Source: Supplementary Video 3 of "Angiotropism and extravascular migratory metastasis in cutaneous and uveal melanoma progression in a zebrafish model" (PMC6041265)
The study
The authors film human cutaneous and uveal melanoma cells together with blood-vessel cells, in 3D co-culture and after injection into zebrafish embryos, to study how tumour cells and vessels interact.

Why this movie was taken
It is one of the co-culture films, here with the uveal melanoma line OMM 2.5-GFP, which came from a liver metastasis. Human endothelial cells (HUVEC, unlabelled, grey) were left overnight on a layer of basement membrane extract gel to form a network of tubules; about 10,000 melanoma cells (green, expressing GFP) were then plated on top of 40,000 HUVEC. Single panel, IncuCyte S3 live-cell imager, 20x dry objective, one frame every 15 min, described as a 24-hour video; filming starts about 2 h after the melanoma cells were plated. No clock or scale bar is visible in the frames shown.

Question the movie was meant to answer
How do uveal melanoma cells behave in the presence of an endothelial tubule network: where are they over time, do they move, and does their shape change?

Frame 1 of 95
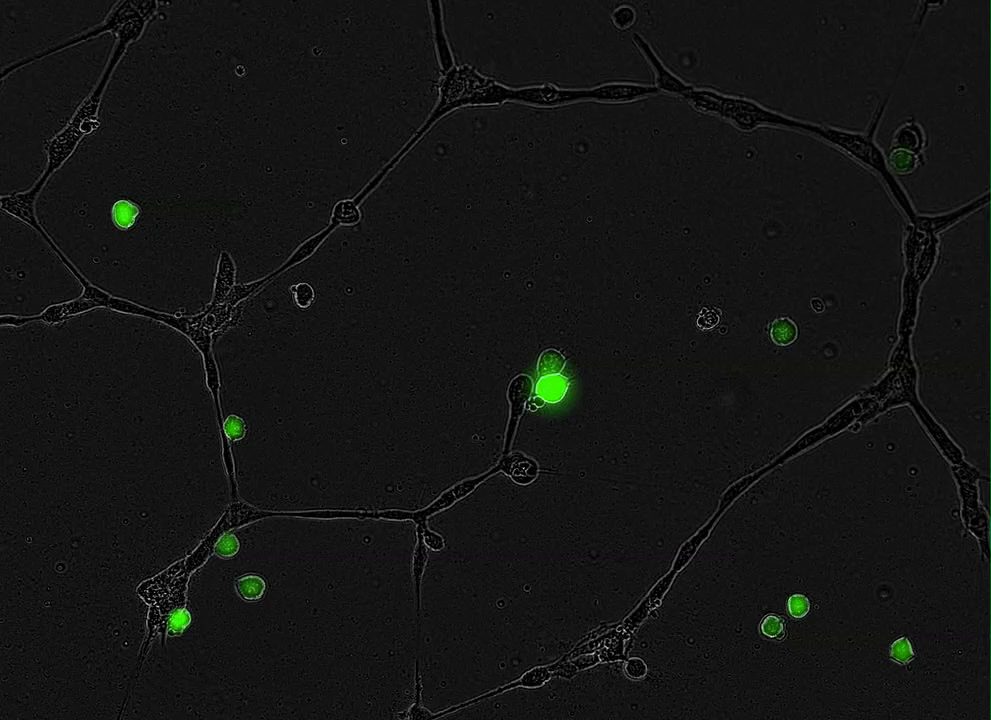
Overnight on basement membrane gel, the endothelial cells have organised into a network: HUVEC bind laminin and collagen IV through integrins, stop spreading, pull on the gel and one another, and align into cords joined at multicellular nodes. Here long, thin cords enclose large cell-free meshes, and one branch ends blindly inside a mesh, so the network is formed but incomplete. These are cords without flow, and a lumen cannot be judged from this view. In other work such networks usually last about a day before tension and cell death break them up.

The GFP-expressing uveal melanoma cells have had about two hours to settle. Nearly all are still round, with no clear protrusions, so they have probably attached weakly and not yet polarised. Of about twelve, roughly half touch or lie beside cords, including a pair near the blind tip, and the rest sit alone on bare gel. Contact could reflect where they landed or early adhesion; one frame cannot separate these. GFP brightness varies widely, probably through expression level and cell thickness. A few unlabelled round cells may be unincorporated or dying HUVEC, or melanoma cells lacking GFP.

The experiment now asks whether isolated melanoma cells reach the endothelium, and whether contact makes them spread, elongate or move along it.

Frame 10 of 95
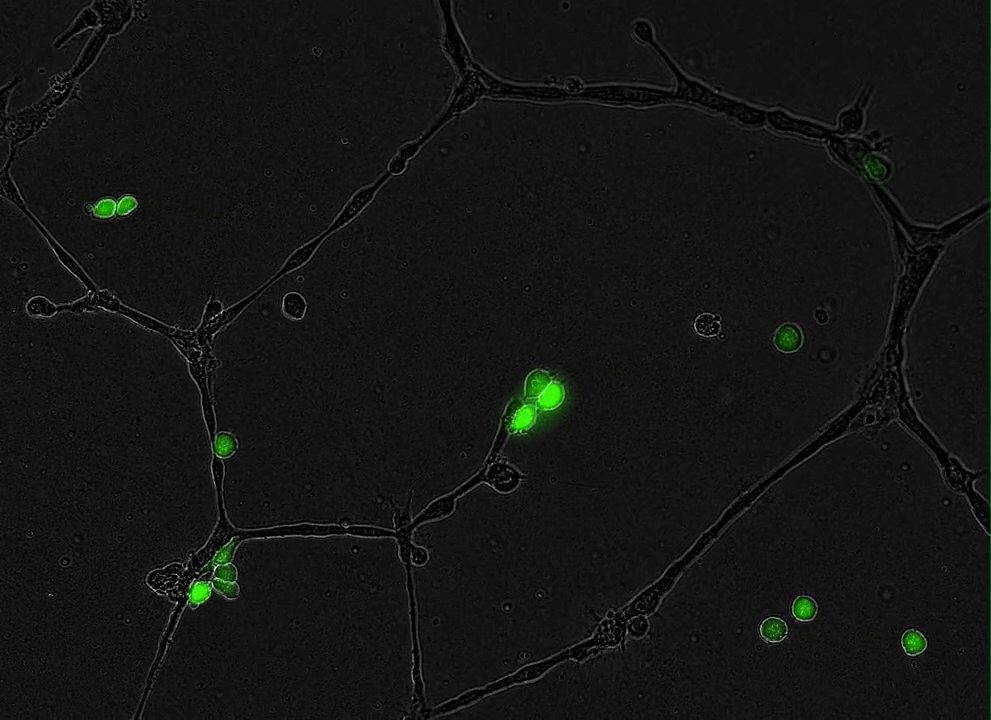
Over these 2 h 15 min the melanoma cells begin to divide and to engage the endothelium. GFP-positive cells rise from 12 to 15, matching three apparent divisions: the brightest cell near the blind tip, one beside the lower node, and one isolated on bare gel. The last shows that division does not need endothelial contact. Some of the earlier roundness may therefore have been mitotic rounding, not just weak attachment.

At the lower node, one melanoma cell flattens into a wedge against the cord, and a neighbour on open gel closes the gap before dividing, so four cells now cluster there. Adhesion and short-range crawling could explain this, though HUVEC traction on the gel may help. At the blind tip, one daughter settles onto the cord end, and the faint cell beside the far cord settles onto that cord. Contact alone is not enough for spreading, since another cord-attached cell stays round, and the isolated cells farther away barely move.

HUVEC keep remodelling: at least three side branches at the network's edges detach or retract, one into a rounded stump, probably under cord tension.

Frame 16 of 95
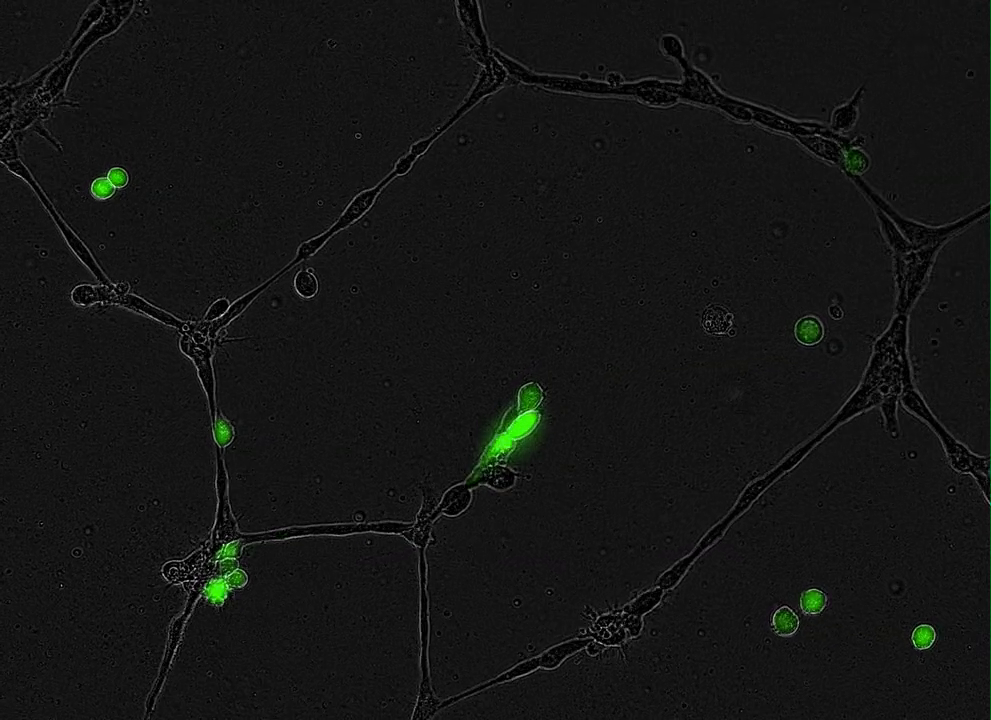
The endothelium-bound melanoma cells now change shape over 1 h 30 min, while those on bare gel do not. At the blind tip, one bright daughter stretches along the cord axis, and the other, after rounding, sends a tapering GFP-positive process down the cord toward its base. Probably integrin adhesions and actin-driven protrusion are using the cord as a guide. The cell on the cord above the lower node, which had stayed round, also flattens against it, so contact may promote spreading after a delay that varies between cells; the faint cell on the far cord still looks round.

HUVEC shorten the blind branch and draw in side stumps, and one unlabelled round cell comes close to a nearby cord. The tip melanoma cells move toward the branch base, so endothelial contraction probably carries them as well as any crawling. The lower-node cluster similarly packs closer.

Isolated cells remain round, but two groups already move. Allowing for drift of the whole field, the earlier daughter pair travels almost one cell diameter toward its nearest node, and the cell facing the far junction about half a diameter toward it; the other three hardly shift. Local gel traction by HUVEC or crawling without visible spreading could do this. No new division is evident: the count stays at 15.

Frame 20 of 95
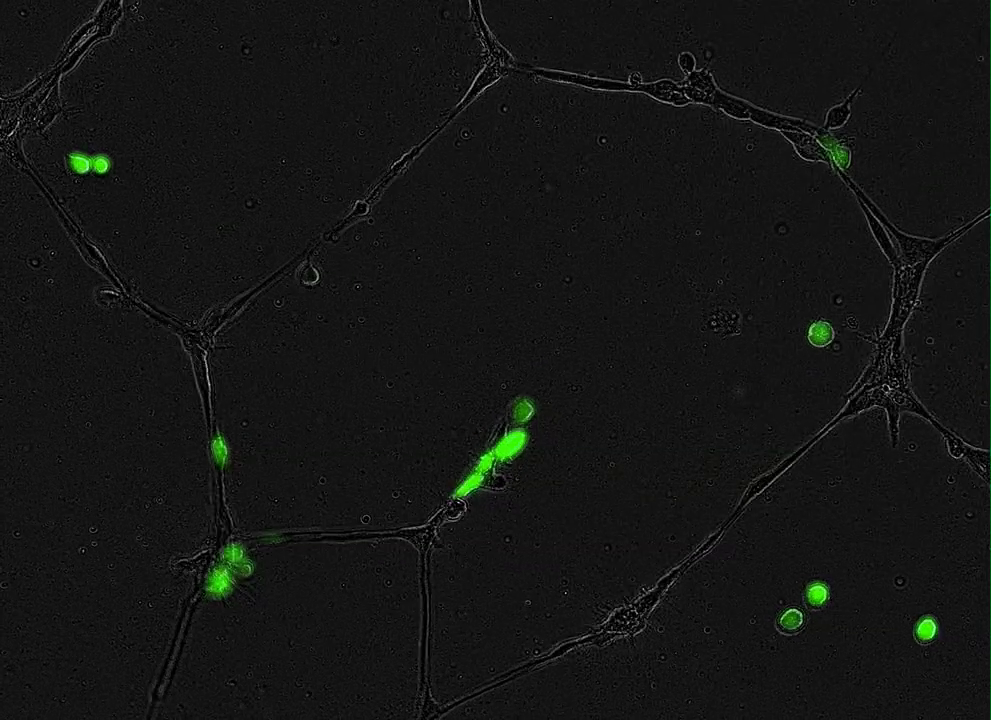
Melanoma cells in contact with the endothelium continue to polarise along it over this hour. The cell on the cord above the lower node narrows into a spindle and shifts slightly toward that node. The faint cell on the far cord, round until now, spreads into an irregular shape against it, supporting the idea of a delayed response to contact. At the blind tip, the process-bearing cell has stretched into a slim body along the cord, while the outermost cell stays round.

A faint GFP-positive streak appears early along the cord leaving the lower node, then persists. It is probably a thin process or flattened cell from the cluster, though whether it lies on or within the cord is unclear.

The isolated daughter pair keeps moving, now about one cell diameter in the hour toward the nearest cord, and one cell becomes slightly pointed. Crawling or gel traction by HUVEC could explain this; the other isolated cells remain round. HUVEC shorten the blind branch further. A focus shift midway makes brightness changes and the cluster's fuzzy edge unreliable.

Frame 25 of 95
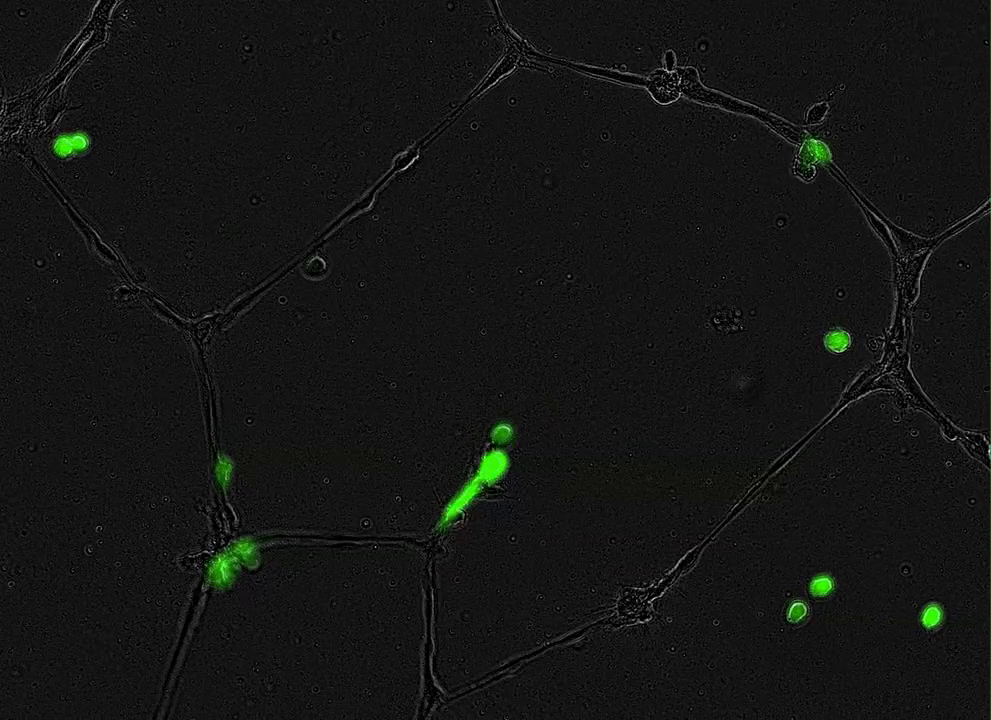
Endothelial contraction now carries the melanoma cells as much as they move themselves. HUVEC draw the blind branch in further, and its melanoma cells shift toward the base together. The leading GFP-positive process now reaches the node without clearly lengthening, so transport along the shrinking branch probably adds to guidance by the cord. The outermost cell is still round.

Gel traction also looks more likely for the isolated cells: the three on open gel drift only slightly, in step with a nearby particle. One round cell nears the endothelial junction, and the daughter pair still advances toward its node; active crawling is possible, especially for the pair, but neither spreads.

Spreading on cords is reversible. The spindle-shaped cell nears the lower node but becomes broader and irregular, and the far-cord cell becomes rounder. Beside it, a bulging cord cell with little or no GFP rounds into a smooth sphere and about 45 min later splits into two lobes, most likely a HUVEC dividing within the network. The faint streak at the lower node shortens and disappears, favouring a retracted process. Other HUVEC on the far cord gather into a compact ball, consistent with tension, mitosis or early death. No new melanoma division is clear.

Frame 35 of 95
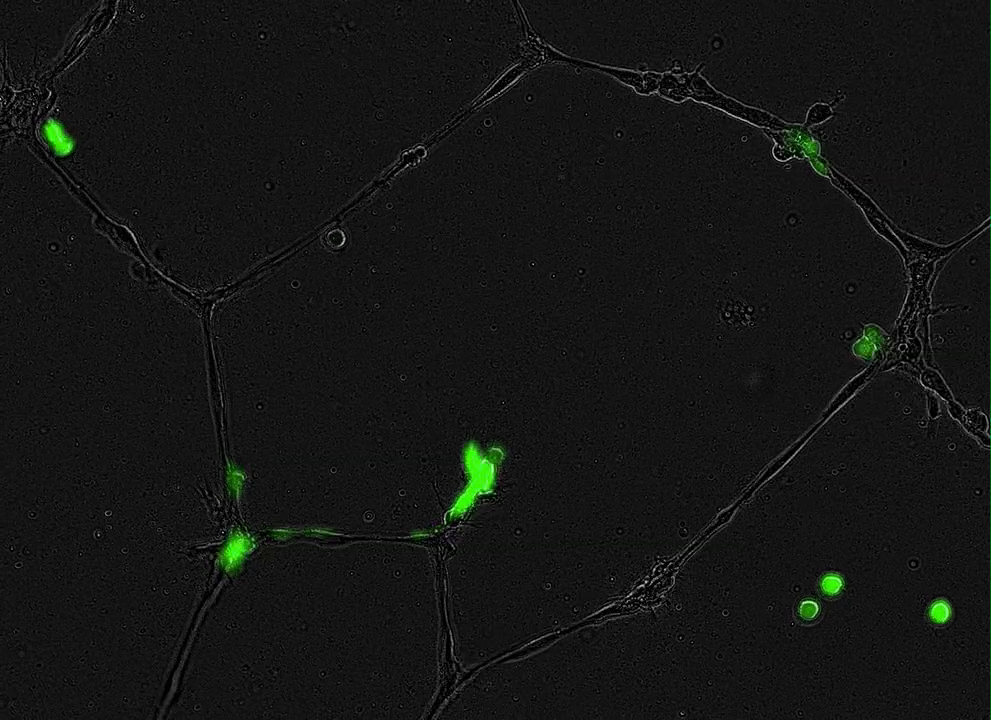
Melanoma cells now extend into the cord between the two lower nodes from both ends. A GFP-positive extension leaves the lower-node cluster about 45 min into this interval and lengthens, while the cluster loses a lobe, so a whole cell is probably flattening onto the cord. The blind branch's leading process passes its node and turns into the same cord. Both become slender streaks, though thin connections to their bright sources could be missed. Turning the corner favours guided protrusion over transport alone, but no cell body has followed there; whether either lies inside the cord remains unresolved.

Two groups reach the endothelium: the daughter pair rotates against its node, and the cell near the far junction moves beyond the general drift, comes to a point facing the junction before its body touches, then makes contact and becomes two-lobed, perhaps starting to divide. The far-cord cell elongates again. The three cells on open gel stay round, strengthening the link between nearness to endothelium and spreading.

The balled HUVEC on the far cord stretch out again, weakening my early-death reading.

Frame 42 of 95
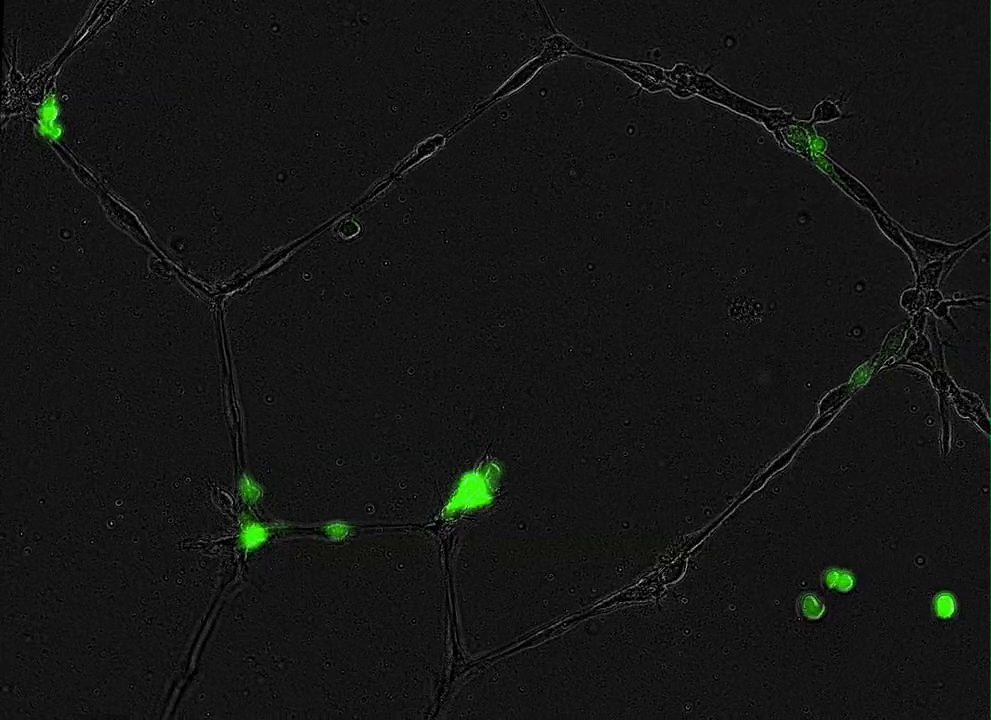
A melanoma cell now moves along the endothelium as a separate unit. The GFP-positive streak from the lower-node cluster leaves its source, advances toward mid-cord, then shortens into an oval body that bulges the cord outline. This supports my whole-cell reading; crawling followed by rounding up or loss of grip is likely. HUVEC may partly enclose it, but this view cannot show whether it lies inside the cord. The opposite streak withdraws within about 30 min without a body following, as a probing process would.

At the far junction, the two-lobed melanoma cell separates into two elongated GFP-positive bodies, probably daughters of a division completed on contact: the brighter one extends onto the adjoining cord, and the dimmer one flattens at the junction. The original daughter pair flattens against its node, while HUVEC retraction packs the blind-branch cells into a clump.

One isolated cell becomes a doublet, apparently by division, yet those on bare gel remain round: proliferation does not need endothelial contact, but spreading still appears linked to it.

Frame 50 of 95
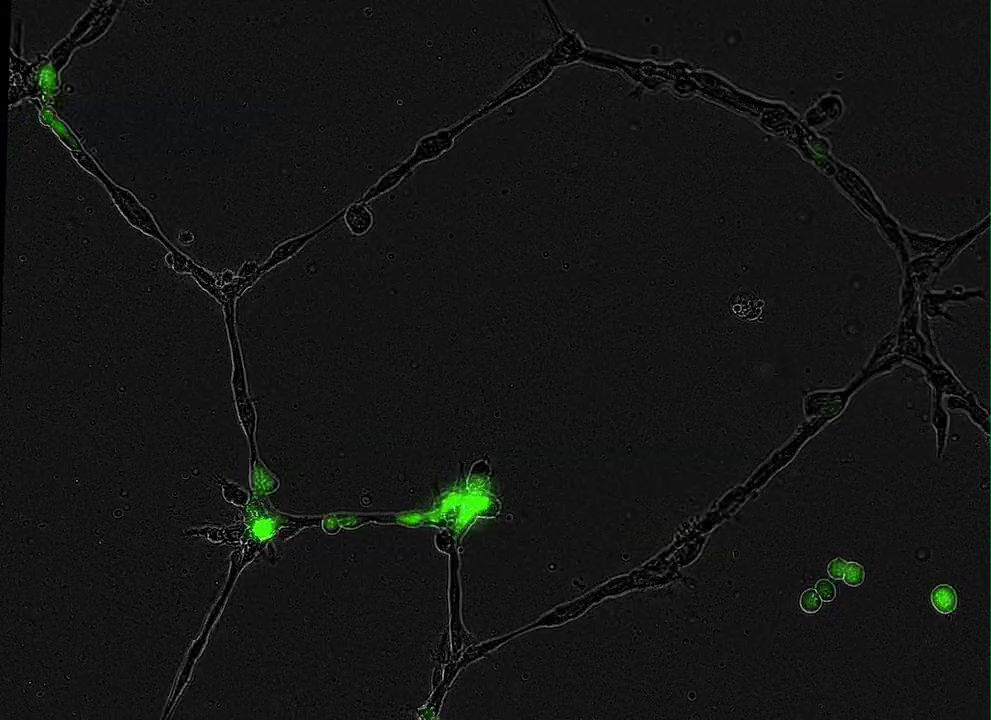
The endothelium-bound melanoma cells are now leaving their clusters along the cords. About 45 min into this 2 h interval, the blind-branch clump again sends a GFP-positive extension into the cord between the lower nodes. Unlike the earlier probe, it persists for at least an hour and thickens, so a cell body may be following it. The former daughter pair separates: one cell stays at its node while the other elongates down the cord. On the far cord below the junction, a slender GFP-positive cell moves away from the node.

These movements in different directions favour cell crawling over shared HUVEC traction. The mid-cord cell, however, stalls and lengthens into a lobed body; division or blebbing could explain this.

On bare gel, another cell divides, yet all five cells there stay round, so proliferation without endothelial contact still does not bring spreading. The network remains connected; a late focus change makes GFP dimming and apparent cord thickening unreliable.

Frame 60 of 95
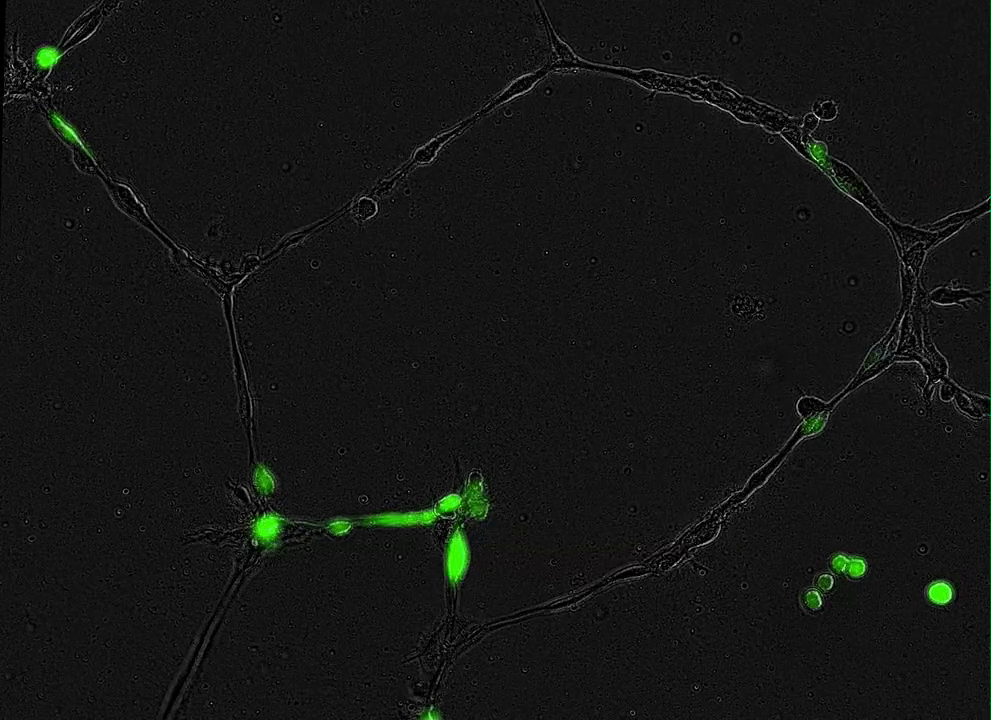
The melanoma clump left by the retracting blind branch now disperses along two cords. Its GFP-positive extension into the cord between the lower nodes becomes a long streak over these 2.5 h, supporting my suspicion that a cell body was following. About 45 min in, another bright cell sends a process into the descending cord; its body follows and ends as a separate spindle there. This sequence of protrusion, body transfer and rear release indicates crawling, and the two directions argue against simple contraction. The spindle fills the cord's width, but whether HUVEC enclose it remains unclear.

The mid-cord cell compacts into one oval body, so my suggestion of division is not supported. At the node across the mesh, one melanoma cell shifts onto the adjoining cord and rounds up, perhaps before mitosis, while its neighbour elongates away. The cell that left the far junction slows on its cord and shortens, so migration is not continuous.

All five cells on bare gel stay round and nearly stationary, again linking motility and elongation to endothelial contact. Focus changes make GFP brightness unreliable.

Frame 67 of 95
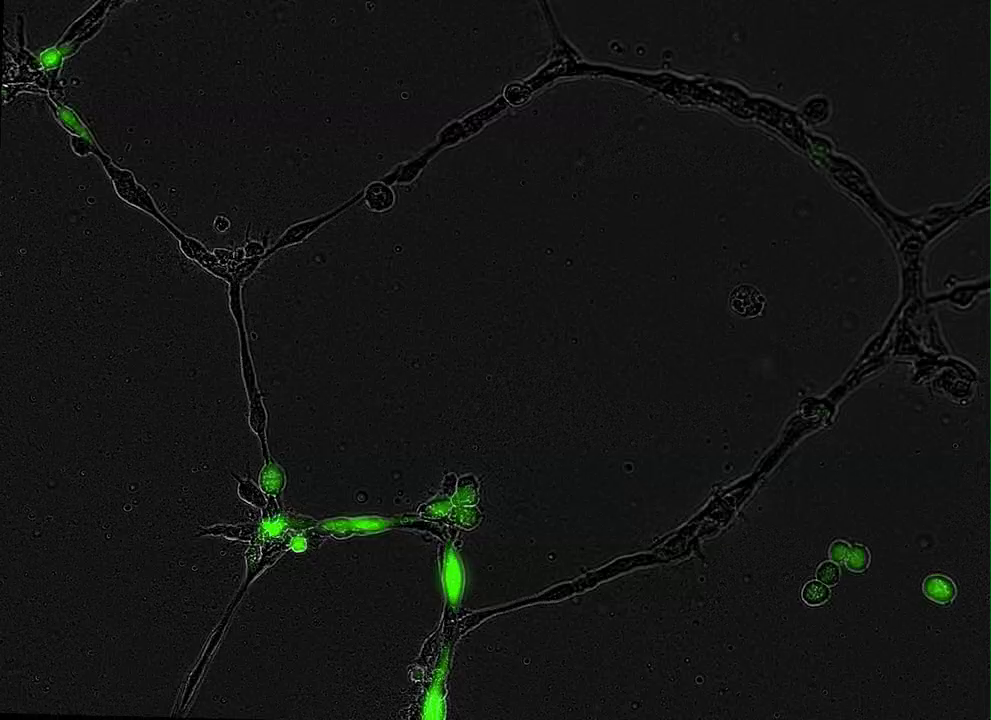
The melanoma cells continue to move along the endothelial cords over these 1 h 45 min. The cell body behind the long streak gathers into a spindle and comes up against the stalled mid-cord cell, while its rear thins to a fine process that still points back to the old blind-branch clump. The body has thus transferred on a second cord, so the streak was a whole cell, but rear release is not complete.

On the descending cord the spindle creeps about one cell diameter toward the junction below, while another GFP-positive cell extends up toward the same junction from outside the field. HUVEC contraction contributes: the descending cord shortens and its lower junction rises most of a cell diameter toward the spindle. The upper cell's progress and the lower cell's advancing process may still include crawling.

The round cell across the mesh does not divide but sends a short process along its cord, weakening my mitosis suggestion. A small round GFP-positive body beside the lower-node cluster could be a rounded cell or a fragment; the final focus change sharpens it and makes dimming elsewhere unreliable.

The network stays connected, though an unlabelled cell rounds up on the upper cord. All five cells on bare gel remain round.

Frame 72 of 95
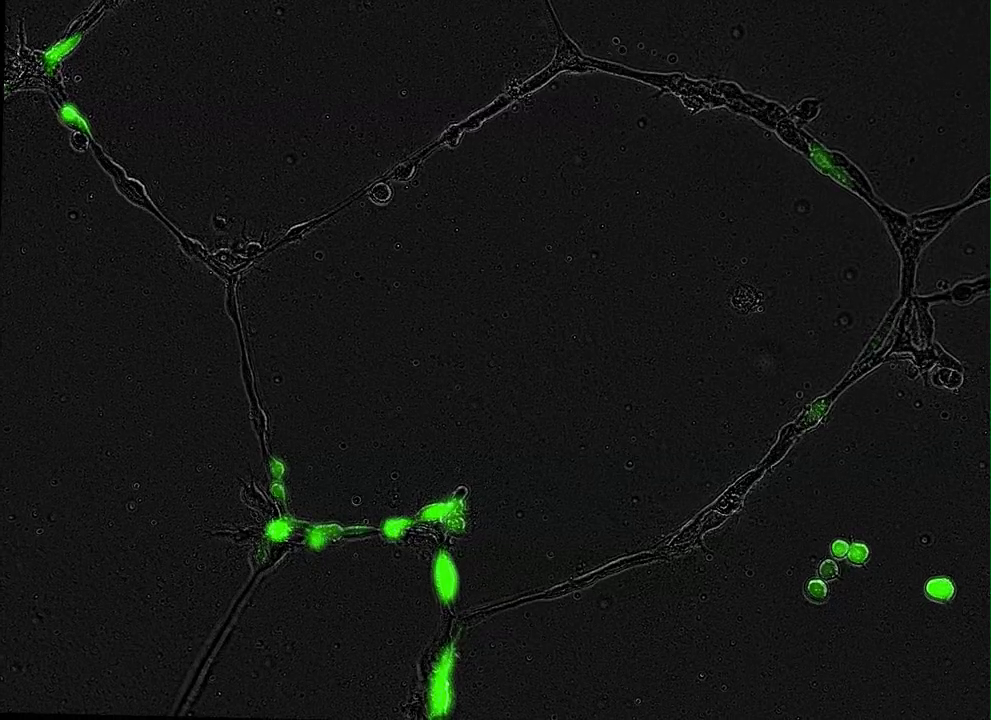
Melanoma cell movement along the endothelium turns out to be reversible, and it can include a sudden recoil. The bright spindle on the cord between the lower nodes keeps a thin GFP-positive process pointing back to its clump. About 45 to 60 min into this 1 h 15 min interval, its body jumps back about one cell diameter and rounds up beside that clump within a single frame step. Its front probably lost grip while a tensed rear tether stayed anchored. The dimmer mid-cord cell remains in place with a fine process.

On the cord above the lower node, one rounded melanoma cell becomes two bodies stacked along the cord within 15 min, and they persist, so this is probably a division. The small body beside the lower-node cluster broadens onto the cord, favouring a living cell over a fragment. Across the mesh, the rounded cell elongates along its cord, further evidence against mitosis. The far-cord cell lies extended along its cord.

A focus change brightens GFP early on, so brightness gains are unreliable; the cell that left the far junction, seen throughout, stays put on its cord. The five bare-gel cells remain round.

